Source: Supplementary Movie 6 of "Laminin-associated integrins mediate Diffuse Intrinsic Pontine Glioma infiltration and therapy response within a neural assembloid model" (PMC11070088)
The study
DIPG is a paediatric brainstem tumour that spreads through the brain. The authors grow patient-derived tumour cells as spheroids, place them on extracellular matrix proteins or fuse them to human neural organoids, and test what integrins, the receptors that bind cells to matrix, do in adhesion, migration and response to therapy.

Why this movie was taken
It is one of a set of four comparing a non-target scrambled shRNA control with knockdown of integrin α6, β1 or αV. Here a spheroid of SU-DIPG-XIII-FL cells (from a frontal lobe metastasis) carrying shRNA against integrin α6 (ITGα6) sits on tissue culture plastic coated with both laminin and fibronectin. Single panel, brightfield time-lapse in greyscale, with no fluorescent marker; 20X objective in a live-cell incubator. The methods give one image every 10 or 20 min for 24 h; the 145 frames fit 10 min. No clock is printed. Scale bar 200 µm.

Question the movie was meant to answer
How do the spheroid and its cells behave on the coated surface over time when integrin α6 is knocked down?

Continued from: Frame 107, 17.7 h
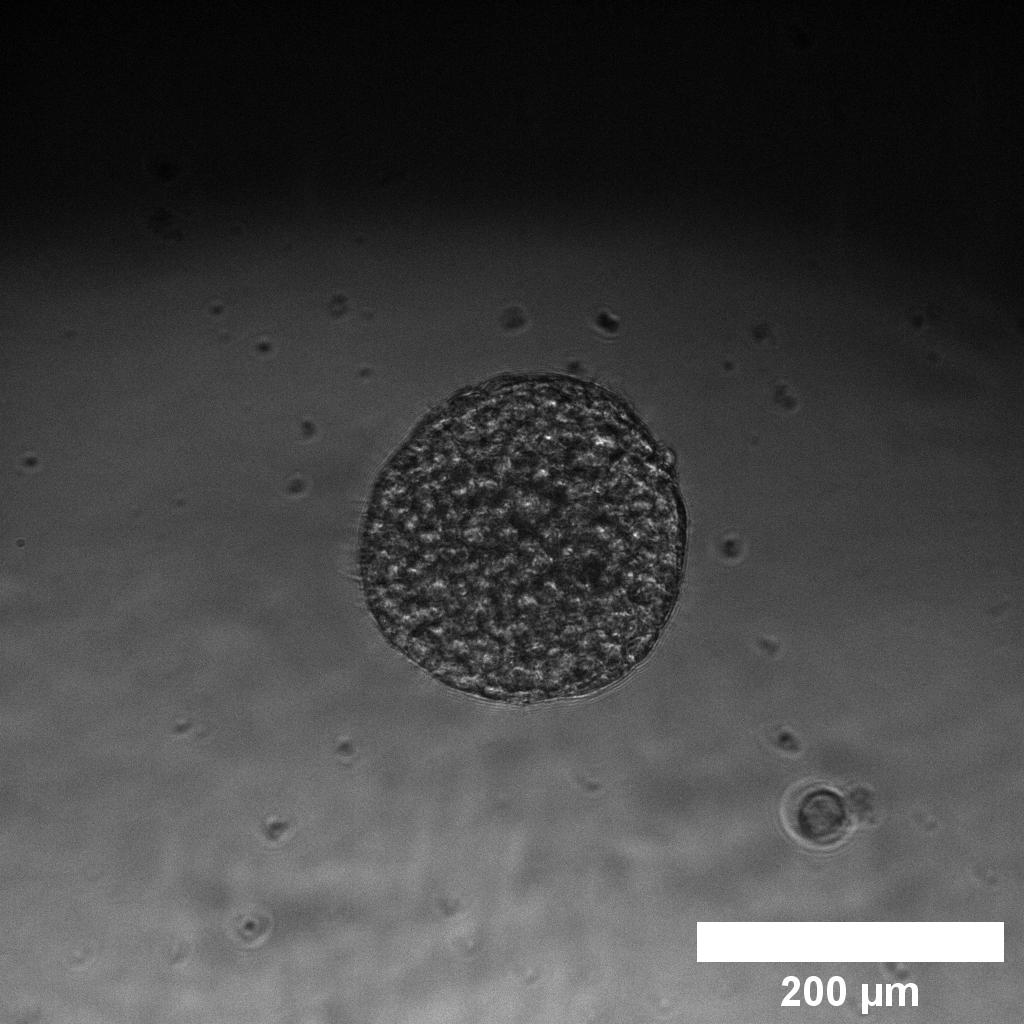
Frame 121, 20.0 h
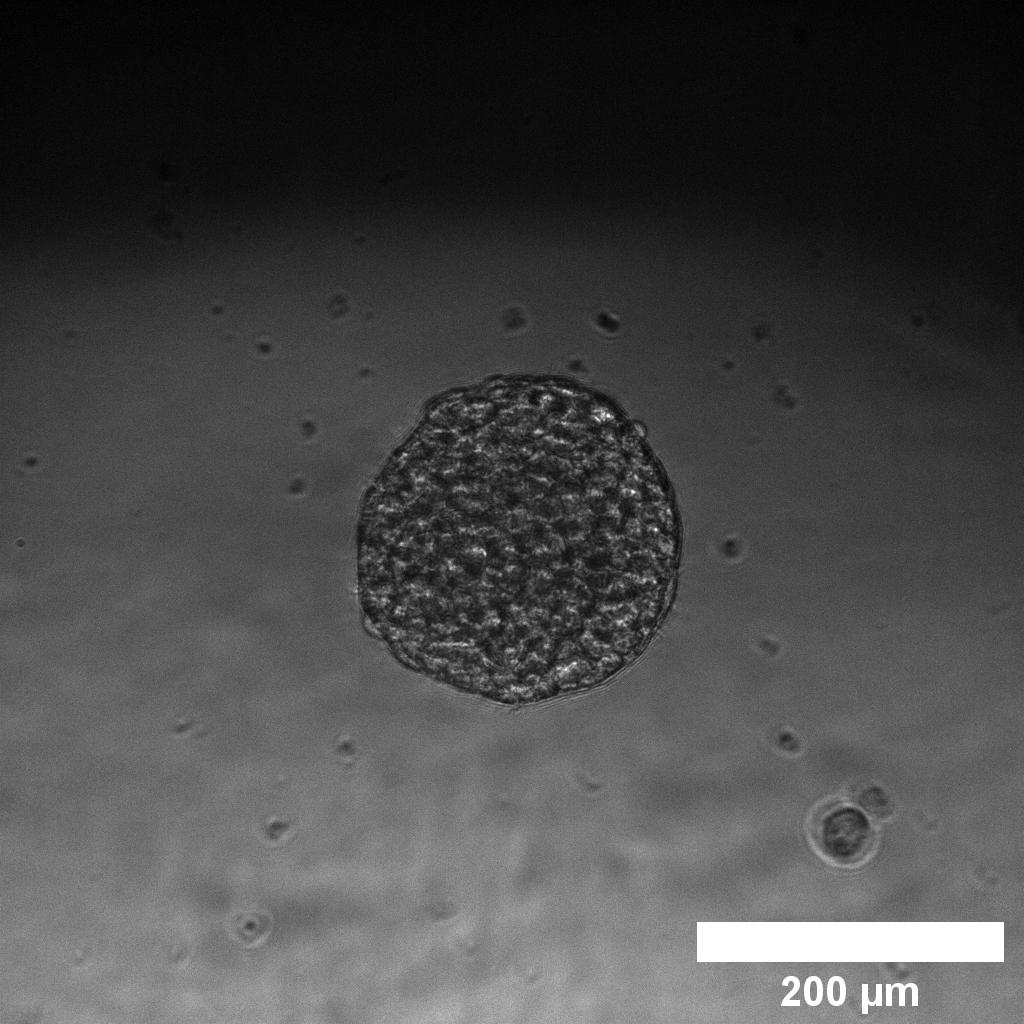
The spheroid makes another reversible excursion, so it still seems loosely held rather than firmly anchored. It shifts about 5 µm one way by 18.0 h, then travels about 16 µm by 18.8 h, riding over the small fixed body just outside its rim. It then creeps back, uncovering that body and ending about 4 µm from its start. A few elastic tethers could pull it back like this. The free rounded cell instead drifts gradually by about 18 µm without returning, so one shared current fits poorly, though local flow or rolling remains possible.

The small rim bump turns roughly 13°, while the bright patch turns less and moves nearer the rim, so pivoting is combined with an out-of-plane roll. Two low bumps emerging on the opposite flank are probably surface cells rolled into profile.

Hair-like processes become less distinct there and no lamella replaces them. With the diameter steady near 212 µm, the cells still show no spreading or invasion. The free cell's companion also shifts about 9 µm, so it is not a fully fixed anchor.

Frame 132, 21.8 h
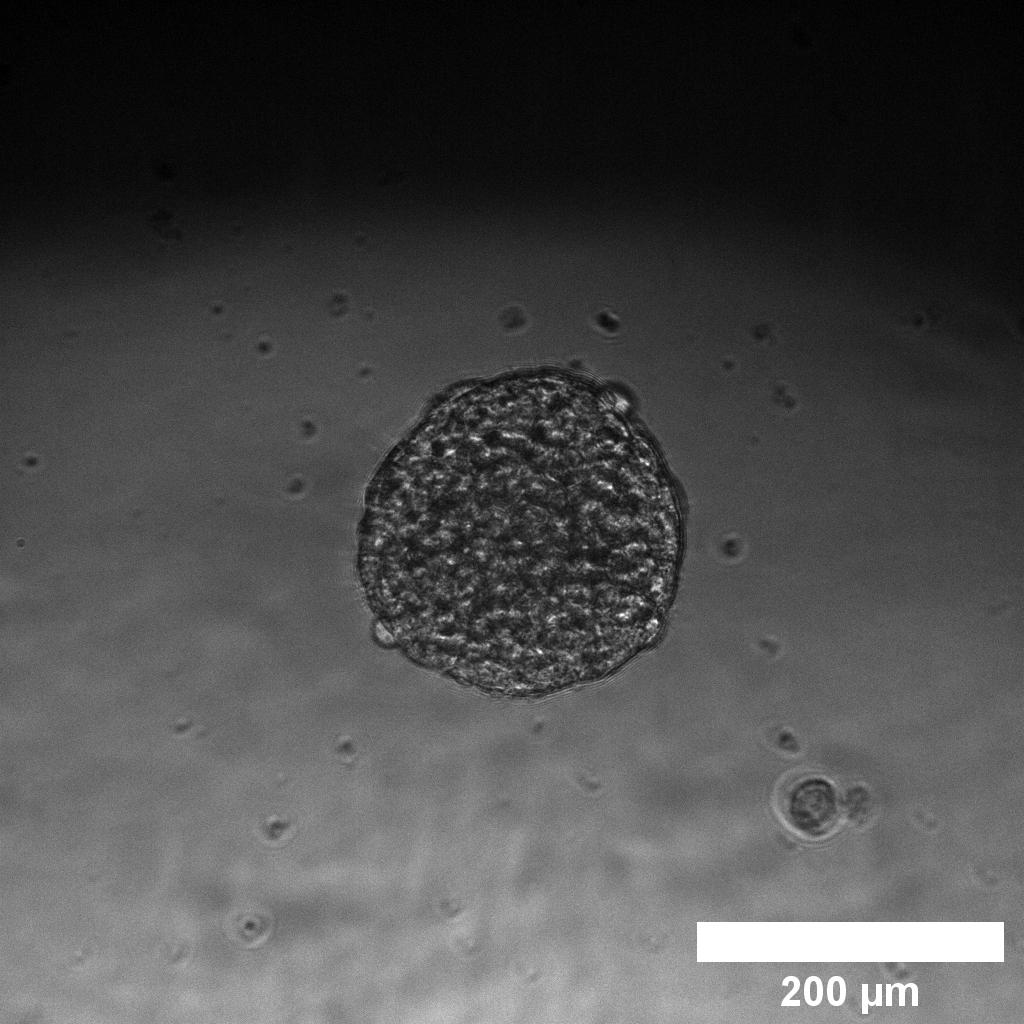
The spheroid goes through another reversible excursion, so its cells still hold it loosely. It barely moves at first, shifts roughly 8-10 µm between 20.7 and 21.0 h, then returns by 21.8 h to about 5 µm from its start. The bumps on opposite sides of the rim swivel together one way, back, and forward again, for a net turn of about 6-12°. Elastic basal tethers could do this. The free rounded cell mostly drifts the opposite way during the outward step and keeps going, ending about 27 µm off, so one shared current again fits poorly, though local flow remains possible.

A bright, cell-sized bulge now stands out where the small rim bump had been, and other bumps become more prominent elsewhere. Several changing at once favours out-of-plane rolling of surface cells into profile over outward migration, though local extrusion is possible.

A small body clears the lower margin, probably loose debris. No lamella forms and the diameter stays near 215 µm: still no invasion.

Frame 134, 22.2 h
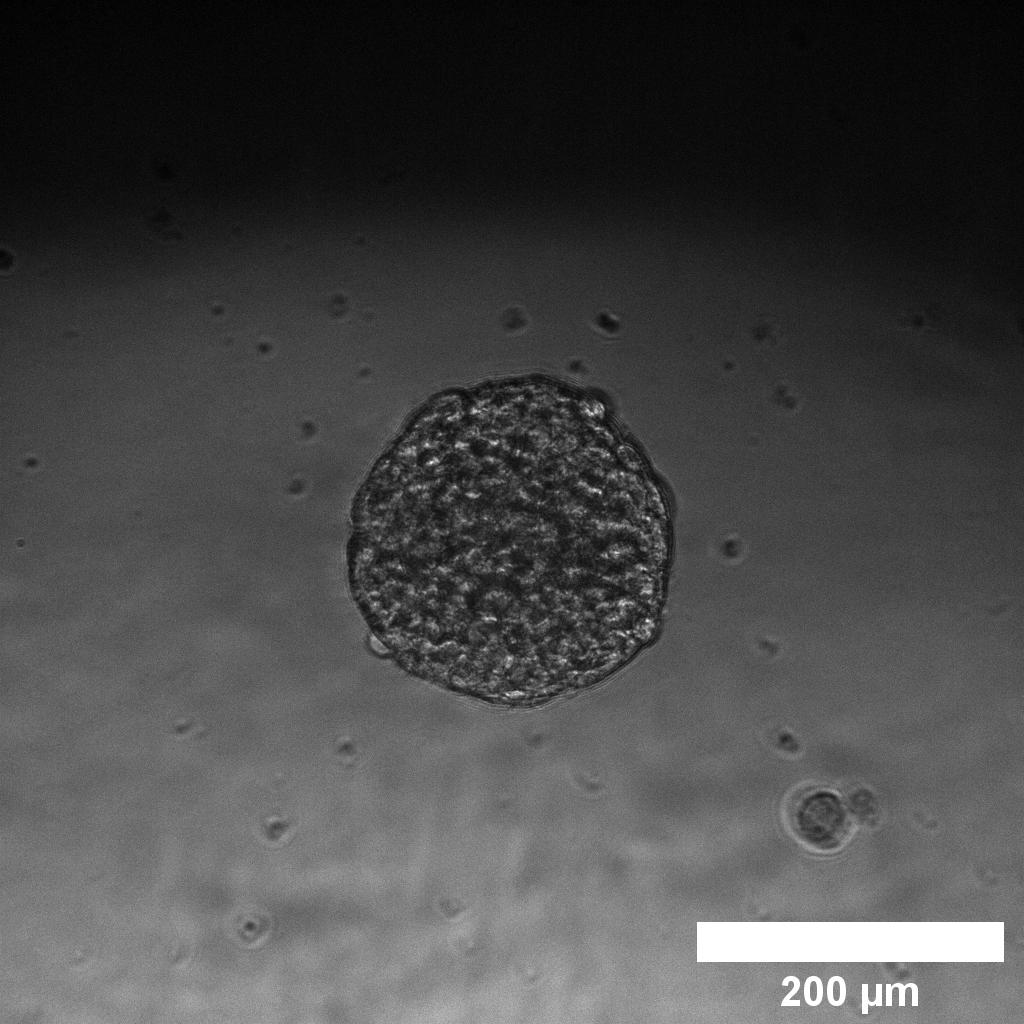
The spheroid slides again as one unit, so its basal cells still have no contacts that hold it in place. It moves about 4 µm in the first 10 minutes and 5 µm in the next, all in one direction, while nearby bodies stay put and the one beside its upper margin is left clear. The rim bumps turn together by only about 2-4°.

The free rounded cell moves about 10 µm over the same time, partly with the spheroid and partly sideways against it, and loose debris enters the field. Medium flow may therefore contribute, although tether recoil or uneven cell pulling would also fit.

The bright bulge sinks into the rim, the opposite bump is partly overlapped by it, and rounded cell outlines appear elsewhere on the surface. Together these support my earlier reading of slight out-of-plane rolling over local extrusion.

Hair-like processes become less distinct, perhaps through focus. No lamella forms, and the diameter stays near 214 µm: cohesion still prevails without invasion.

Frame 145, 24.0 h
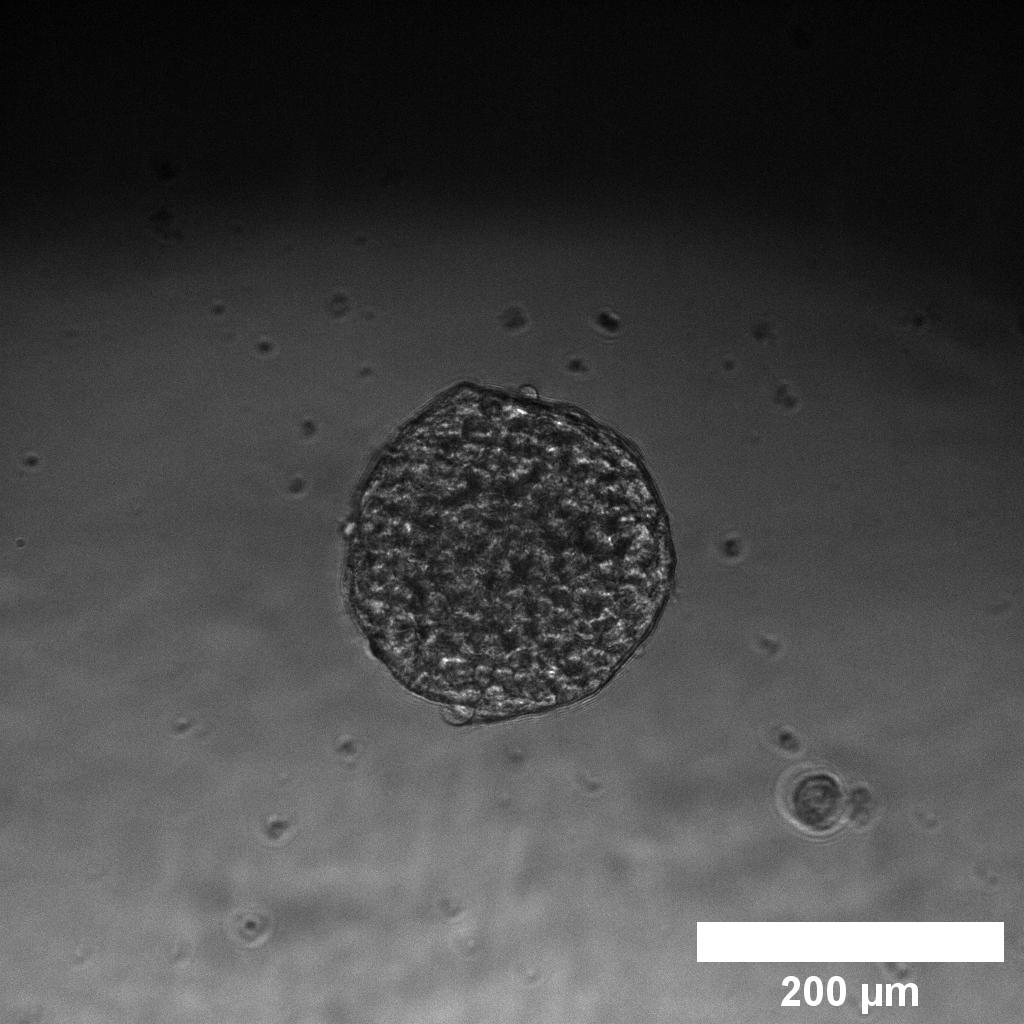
The movie ends with the spheroid still loosely held and making its largest in-plane turn so far. Two opposite rim bumps travel round the same way by roughly 25-35°, mostly by 22.8 h, with a second burst before 23.7 h. The aggregate meanwhile moves about 13 µm out, returns by 23.3 h, then shifts out again, finishing 7-9 µm from its start. Because the turn is not undone when position recovers, simple elastic recoil, which I favoured earlier, explains it poorly. Contacts releasing and reforming, or gentle flow, fit better: the free cell partly shares the later movements, and debris still drifts by.

A clear, rounded bump and a small bright one newly stand out on the rim, through blebbing or rolling. The diameter is about 213-222 µm, with no lamella or emigrating cell.

Over 24 hours, whatever contact remained did not produce spreading or invasion. In the study's scrambled-shRNA movie, on the same coating, cells flatten outward and the footprint grows more than threefold in 24 h. The contrast supports a need for α6 in productive adhesion, though one movie of each cannot exclude differences in spheroid health or off-target effects of the shRNA.

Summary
DIPG cells leave a spheroid when integrins grip the matrix and couple it to actin, so that traction overcomes cell-cell cohesion. Here cohesion prevails for 24 h. The spheroid begins compact, about 215-220 µm across, with a few fine, filopodium-like processes at its margin from the start. These persist or recur, but none is seen to widen into a lamella or lead a cell outward. Instead, the whole aggregate slides, pivots and probably rolls while nearby bodies stay put. It drifts out and quickly returns around 5.7-7.2 h, rocks until about 11.5 h, steps about 15 µm between 13.7 and 14.2 h, then retreats by 17.7 h. Further reversible excursions follow, and it turns about 25-35° after 22.2 h; its turns go back and forth but add up to roughly a quarter turn in one direction. Sparse, short-lived basal contacts would explain this, but passive movement in gentle flow remains possible. Rounded bumps come and go on the rim, yet the diameter ends no larger than it began, about 2% smaller.

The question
With α6 targeted, the spheroid stays rounded and cohesive, moves as a unit, and neither spreads nor releases migrating cells onto laminin plus fibronectin. The frames at 0.0, 10.2 and 24.0 h show this unchanged state; those at 14.2 and 17.7 h show it displaced, then moved back, without flattening. The study's companion movies give this meaning. The scrambled control already grips the same coating at its first frame and its footprint grows about 3.6-fold. The β1-knockdown spheroid also stays round and slides, whereas the αV-knockdown spheroid puts out anchored points and spreads partly for some hours before rounding up. The α6 phenotype therefore resembles loss of β1, as expected if α6β1 carries much of the grip. One spheroid per condition, of different sizes and perhaps not equally settled at the start, cannot prove this; nor can brightfield reveal knockdown level, basal adhesions or viability.

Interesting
Fibronectin receptors do not rescue the spheroid. In the single-coating movies of the same line, cells pour out on laminin, whereas on fibronectin the spheroid stays round and shifts about, sending out long thin processes and few cells. Losing α6 may thus leave the cells effectively on fibronectin alone, and here even those long processes are missing. I am moderately confident; repeating the knockdown on each coating, with α6 re-expression, would test it.

Margin cells make fine processes without lamellae. Probing may persist while adhesions fail to mature; some processes could be retraction fibres. I am confident that no lamella is visible, but only moderately confident that these are filopodia. Imaging F-actin, paxillin and active β1 at the base would help.

A free rounded cell beside the spheroid never flattens and swings around a smaller companion. If viable, it suggests that weak matrix engagement, not just cohesion, limits spreading; it may instead be dying, so confidence is low. Its step-by-step movements do not follow the spheroid's, which argues against one strong shared current but not against local flow. Viability dyes, tracer beads, traction imaging and myosin inhibition would separate flow from cell pulling.

